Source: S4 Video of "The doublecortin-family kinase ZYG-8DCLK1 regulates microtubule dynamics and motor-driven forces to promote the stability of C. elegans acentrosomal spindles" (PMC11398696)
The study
The authors ask what ZYG-8, a microtubule-associated protein, does in the meiotic spindle of oocytes, which forms without centrosomes. ZYG-8 carries a GFP::degron tag in worms expressing the ubiquitin ligase TIR1 in the germ line, so adding auxin triggers its degradation.

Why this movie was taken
Other films used oocytes held in metaphase by emb-30(RNAi). This one shows an oocyte without that arrest, dissected straight into medium containing auxin (500 µM in the Methods) and imaged immediately; a vehicle-treated oocyte is the control, in a separate movie. Single panel. Green is GFP::tubulin (microtubules); magenta is mCherry::histone (chromosomes), which can be dim. GFP::ZYG-8 is not detectable at these settings. Maximum-intensity projection from spinning disk confocal stacks (15 planes, 1 µm apart). The printed clock runs from 0.0 to 15.0 min over 31 frames, about 0.5 min per frame (the Methods state a stack every 20 s). Scale bar 5 µm.

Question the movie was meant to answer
In an oocyte that is not arrested, what happens, if anything, to the spindle and chromosomes during auxin exposure?

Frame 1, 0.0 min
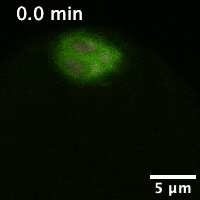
The oocyte is building or holding a meiotic spindle without centrosomes. In C. elegans, microtubules form near the chromosomes after nuclear envelope breakdown, and motors and crosslinkers sort them into bundles and gather their ends into two poles. Each of the six bivalents in meiosis I (or six sister pairs in meiosis II) is flanked by lateral bundles. Without an arrest, the anaphase-promoting complex should trigger anaphase: the spindle normally shortens and moves to the cortex, then elongates as the chromosomes separate. ZYG-8 binds microtubules, and auxin lets TIR1 mark it for destruction, so the test is whether a spindle losing ZYG-8 keeps its shape and still segregates chromosomes.

At the start, tubulin fills a compact body about 7 µm long and 6 µm wide, close to the oocyte surface. It tapers to a pole-like tip on one side but stays broad and rounded on the other, so bipolarity is not clear; a tilted spindle seen in projection could look the same. Dim histone marks about four masses, and tubulin is weaker over the two larger ones, as expected where chromosomes exclude microtubules. Six chromosomes probably overlap in these masses. Neither the meiotic division nor the exact stage can be fixed yet, and ZYG-8 has probably only begun to be depleted.

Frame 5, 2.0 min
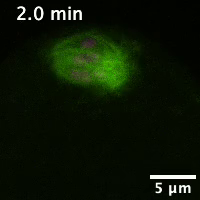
The spindle is lengthening and losing its tapered end, with no sign yet of ordered anaphase. The body grows from about 7.5 to 9 µm long, and within the first minute its pole-like tip broadens into a blunt front where tubulin becomes concentrated. That earlier tip was therefore not a stably focused pole. Microtubules at this end may be splaying as ZYG-8 is lost, but a tilted spindle rolling in the dissected oocyte could also lengthen its projection and bring a pole into view.

The chromosomes spread relative to one another: the large outer mass resolves into separate bodies by 1.0–1.5 min, giving at least five, consistent with overlap hiding some of six. One chromosome now sits apart near the spindle's surface-facing edge, in a tubulin-poor zone bordered by thin arched bundles. The chromosomes do not form two opposing sets, so this looks like rearrangement, or a changing view, rather than segregation. Two minutes is also early to assign it to ZYG-8 loss.

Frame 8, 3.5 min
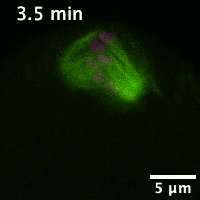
The spindle is bending as it lengthens slightly, to about 10 µm, and its chromosomes still sit between two microtubule masses rather than segregating. By 2.5 min the outermost chromosome shifts about 1 µm toward the surface, under an arched bundle. Bundles on either side then meet near the outer chromosomes at a steep angle by 3.5 min. One end has become a compact, tubulin-rich pole that swings deeper into the oocyte; the other stays broad and weaker. Bundle sliding pushing on a poorly braced midregion could produce this bowing, and loss of ZYG-8 might weaken that bracing, but rotation of a tilted spindle could contribute.

About six histone bodies now form an irregular band across the spindle, matching six unsegregated bivalents or sister pairs, although overlap could hide others. The compact pole weakens my earlier suggestion that this end was splaying. Without the vehicle control, the bend cannot yet be assigned to ZYG-8 loss.

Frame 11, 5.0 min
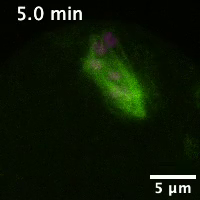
The spindle swings its axis deeper into the oocyte and narrows, but keeps its two ends apart. The tubulin-rich end pushes about 1.5 µm deeper while the broad, weaker microtubule mass draws in by about 2.5 µm, mostly after 4.0 min, so by 5.0 min the bend has become one slanted body, turned roughly 25° further from its 3.5 min axis. Its length stays at 9–10 µm while its width falls from about 6 to 4 µm. The weaker end persists as a corner beside the chromosomes, so neither half has collapsed toward the other. The deep end looks split at 4.5 min and pointed at 5.0 min, so its focus is changing within half a minute.

Chromosomes keep a span of roughly 6 µm but now lie strung along the microtubules. Two remain near the surface, where the overlying bundles have thinned, leaving them at the edge of the array. At least five bodies are visible, in no two matching sets, so this is not normal anaphase.

A spindle pivoting about its chromosome band would narrow in projection and swing its axis in this way. Partial folding of a weakly braced spindle, perhaps as ZYG-8 is lost, could do the same, and one projection cannot separate the two.

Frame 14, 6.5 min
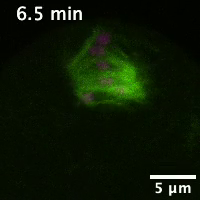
The spindle foreshortens and then opens out again, which fits a body turning in three dimensions better than one that breaks down. Its length drops from over 9 µm to about 7 µm by 6.0 min and is back near 8.5 µm half a minute later, while the deep tip blunts by 5.5 min and draws back about 1.5 µm toward the surface. By 6.5 min two broad microtubule masses again flank the chromosomes, neither with a single focused pole, and the array spans about 8 µm in both directions.

Rotation alone accounts less well for the bundles peeling from the edges, one running straight to the surface chromosomes and another arching along the deep side of a tubulin-poor gap. Weakly held outer bundles, possibly from ZYG-8 loss, could splay in this way.

Six chromosomes form an uneven row. The two deepest, overlapping at 5.0 min, move apart steadily to 3.5–4 µm on opposite sides of the spindle, about half of that after 6.0 min. The two are already distinct among six bodies by 5.5 min, so this is probably two whole chromosomes losing alignment, or coming into view side by side, rather than one pair separating in anaphase.

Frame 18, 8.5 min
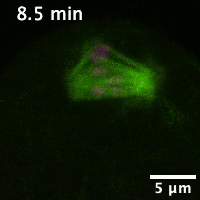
The spindle is drawing back together across its width while lengthening between its two ends, so the opening at 6.5 min was at least partly reversible. Most of the narrowing comes between 7.0 and 7.5 min, when the surface chromosomes move about 1.5–2 µm deeper and loose bundles on the deep side are regathered or lost from view. By 8.5 min the array is about 10 µm long and 6.5 µm wide, and bundles from both ends converge on the surface chromosomes, apparently keeping them linked to the spindle. Both ends stay blunt, the stronger one still richer in tubulin.

Five separate chromosomes are visible, with a sixth probably overlapped near the surface. The two deepest stay about 3.5–4 µm apart until 8.0 min and then lie only about 2 µm apart at 8.5 min, so chromosomes shift back and forth relative to one another instead of moving steadily apart. They are staggered but form no two matching sets, and the spindle has not shortened as expected before anaphase.

Sliding between microtubules without firm pole focusing could produce this shape, possibly because ZYG-8 is falling, though rotation may contribute.

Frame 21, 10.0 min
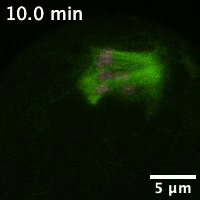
The spindle is losing order at both ends, and most of the change comes after 9.5 min. The weaker microtubule mass thins beside the surface chromosomes and gathers into an off-axis point on its deep side, while the stronger end fans out, trailing a faint tail deeper into the oocyte. Between them the deep edge caves in, leaving one chromosome in a tubulin-poor gap. Overall length falls only slightly, from about 10 to 9 µm.

The surface chromosomes, bordered by bundles from both ends at 8.5 min, now show clear bundles only toward the stronger end, so their attachment looks lopsided. About six chromosomes are visible, four in a row near the weaker mass and two nearer the stronger end. The deepest two move apart to nearly 4 µm by 9.5 min, then lie about 3 µm apart, so this is still not coordinated anaphase.

Weakened crosslinking as ZYG-8 falls could let bundles splay and regroup off-axis; rotation would not easily produce such different ends, but it may contribute.

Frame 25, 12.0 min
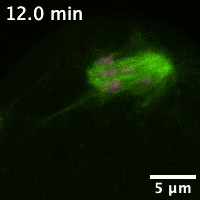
The spindle is gathering its main body again but not containing all its bundles. It narrows from about 6 to 4 µm while staying about 9.5 µm long. The deep gap fills by 10.5 min. The weaker mass's off-axis point then shrinks, and by 11.0–11.5 min that mass is a thin layer against the chromosomes, before rounding slightly. The stronger end tightens into a tip, then blunts by 12.0 min, so its focus is again short-lived.

From the weaker end's deep corner, a bundle faint at 11.0 min reaches about 7 µm into the cytoplasm by 12.0 min. Microtubule growth, outward sliding or pulling from outside could extend it if ZYG-8 loss weakens crosslinking, though a bundle swinging into the imaged volume would look similar.

About six chromosomes remain, four near the weaker end and two toward the stronger, still not two matching sets. At 11.0 min tubulin lay on both sides of the surface chromosomes, so the lopsided attachment I suggested at 10.0 min was at most temporary.

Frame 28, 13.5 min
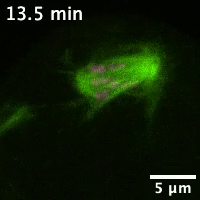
The spindle keeps shedding bundles from its edges while its core holds together at about 9.5 µm, so its margins are loose but it is not collapsing. The long cytoplasmic bundle is still clear at 12.5 min and dims by 13.0 min, which argues against sustained growth; its microtubules depolymerised or swung out of view. By 13.5 min a shorter bundle leaves the weaker end's deep corner beside two thin spikes, and the stronger end's deep tail reaches roughly 5 µm. The weaker mass thickens again. Loose anchoring of outer microtubules, perhaps as ZYG-8 falls, could produce this.

Six chromosomes are visible, four clustered near the weaker end and two reaching past the middle toward the stronger end. Several show two lobes lined up along the spindle axis, as whole bivalents or sister pairs would, so partners have not separated and no anaphase is evident.

A separate tubulin rod without visible histone enters the field by 12.5 min, and by 13.0 min a faint strand joins it to the spindle's deep corner, where the long bundle had been. Over these 1.5 min the spindle shifts about 1 µm toward the rod while the oocyte surface barely moves. The strand may pull on the spindle, but cytoplasmic drift would look similar. The rod may be a detached bundle or another microtubule structure; its origin lies outside the view.

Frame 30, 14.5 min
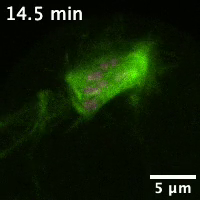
The spindle is becoming two blunt faces rather than two narrow ends. The weaker mass widens by 14.0 min, and by 14.5 min its bundles run across the end, split by a thin tubulin-poor slit. The stronger end, still compact at 14.0 min, then fans out toward the surface. The ends are now about 4–5 µm wide, and the array keeps its length of about 9–9.5 µm. In other work, ZYG-8 depletion turned oval metaphase spindles rectangular [PMC10775986], so this outline would fit falling ZYG-8; the body also tilts by roughly 10°, so a changed view may contribute. The stronger end's deep tail mostly disappears, so its microtubules depolymerised or left the imaged volume.

The six chromosomes stay loosely staggered, four in an oblique band near the weaker end, one near the surface and one toward the stronger end. The closely paired surface bodies could be two lobes of one chromosome. There are no two matching sets, so anaphase is still not evident.

The separate tubulin rod frays into dimmer, curved strands without visible histone, so it was a bundled array rather than one stiff fibre. The spindle moves about another 1 µm toward it, closing the gap at the weaker end.

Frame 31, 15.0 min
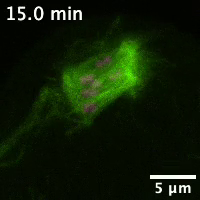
The spindle ends the movie as a wide, nearly rectangular array with two blunt faces. From 14.5 to 15.0 min the stronger end spreads into a band about 5 µm wide, matching the weaker end, while the long axis stays at about 9–9.5 µm, so there is no clear shortening of the kind that precedes anaphase. Broad ends are not proof of ZYG-8 loss: the study's vehicle-treated arrested spindle also has blunt ends about 4–4.5 µm wide, and some rectangular spindles occur with tagged ZYG-8 even without auxin [PMC10775986].

A tubulin-poor gap opens beneath the surface chromosome, while a thick bundle along the deep edge still joins the ends. Histone toward the stronger end is now a distinct body, which makes six when the surface pair is counted as one. Six fits meiosis I bivalents or meiosis II sister pairs; no histone-bearing polar body is in view, which leans toward meiosis I. Five lie in a loose, oblique band and one nearer the stronger end, not in two matching sets. Strands of the frayed rod now reach the weaker end.

Over 15 min the chromosomes stay associated with microtubules, but neither stable poles nor anaphase appear. The study's vehicle-treated unarrested spindle instead stays compact, shortens from about 7 to 4 µm and shows two separating chromosome masses by about 9 min. That supports an effect of auxin, but it was a single meiosis II spindle already about to shorten, so the missing anaphase here could still reflect an earlier stage.

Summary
A C. elegans oocyte builds its meiotic spindle without centrosomes: motors and crosslinkers sort microtubules into bundles, gather their ends into two poles and hold chromosomes along their sides. Here that organisation is present but unstable. At 0.0 min tubulin forms a compact body about 7 µm long with one tapered end; by 3.5 min it is about 9.5 µm long and bent, with chromosomes between two unequal microtubule masses. It swings and narrows by 5.0 min, appears only about 7 µm long at 6.0 min, and has both broad masses again by 6.5 min, so turning in three dimensions probably explains much of this stretch. By 8.5 min the array is about 10 µm long with blunt ends. Edge bundles then splay, regroup and extend into the cytoplasm (10.0–13.5 min), and by 15.0 min the array is wide and nearly rectangular, still about 9–9.5 µm long. Six histone bodies, several two-lobed, stay associated with microtubules, unevenly placed, and never form two separating sets. Loss of ZYG-8 would fit: in other work its depletion gave rectangular, unstable metaphase spindles [PMC10775986]. The mechanism is open. ZYG-8 has been proposed to stiffen microtubules [PMC13340844] and, in anaphase, to keep the crosslinker SPD-1 off the spindle [PMC10775986], so simple loss of crosslinking is only one guess.

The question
The movie answers partly. During auxin exposure, this unarrested spindle lengthens and bends (3.5 min), changes its outline, sheds edge bundles (13.5 min) and ends broad (15.0 min). Its chromosomes remain bound but poorly aligned, and no anaphase is seen within 15 min. The study's vehicle-treated unarrested spindle behaves differently: it stays compact, shortens from about 7 to 4 µm and separates two chromosome masses by about 9 min. The arrested pair differs too, the vehicle spindle staying near 10 µm with aligned chromosomes while the auxin-treated one elongates to about 18 µm with splayed bundles. The instability is therefore probably an effect of auxin and does not need an imposed metaphase arrest. Three things stay open. The unarrested control has a polar body and is in meiosis II, already close to anaphase, whereas the oocyte here is of uncertain stage, perhaps meiosis I, and was not clearly bipolar at 0.0 min. Blunt ends of similar width occur in the arrested vehicle spindle, so they are weak evidence of failed pole focusing. ZYG-8 loss is not measured, and one projected oocyte cannot show whether anaphase is blocked or simply later; elsewhere, ZYG-8-depleted spindles that broke down still formed bipolar anaphase spindles [PMC10775986].

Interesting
1. A separate tubulin rod without visible histone enters by 12.5 min, is linked to the spindle by a faint strand at 13.0 min, and frays into curved strands that reach the weaker end by 15.0 min. Meanwhile the spindle moves about 2.5 µm toward it within a nearly still oocyte. It could be a detached spindle bundle or a cytoplasmic array, and the strand might pull. Its presence is certain, its origin and any pulling unknown. Wider, deeper stacks with an end-binding protein such as EBP-2, and laser cutting of the strand, in auxin and vehicle, could test it.

2. One end stays richer in tubulin in most frames from 3.5 to 15.0 min. The two half-spindles may differ in nucleation or microtubule stability, or tilt may place one end nearer the objective. I am moderately sure of the difference, unsure of its cause. Three-dimensional intensity measurements, with a pole marker such as ASPM-1 and photobleaching recovery at each end, could test it.

3. Tubulin signal in the projected spindle roughly doubles over the 15 min, while in the unarrested control it falls as anaphase proceeds. Microtubules may keep accumulating on a spindle that has not entered anaphase, or the spindle may have moved to a better imaged depth, since the cytoplasm also brightens somewhat. This is tentative; a depth-corrected ratio of spindle to cytoplasmic tubulin in several oocytes could test it.

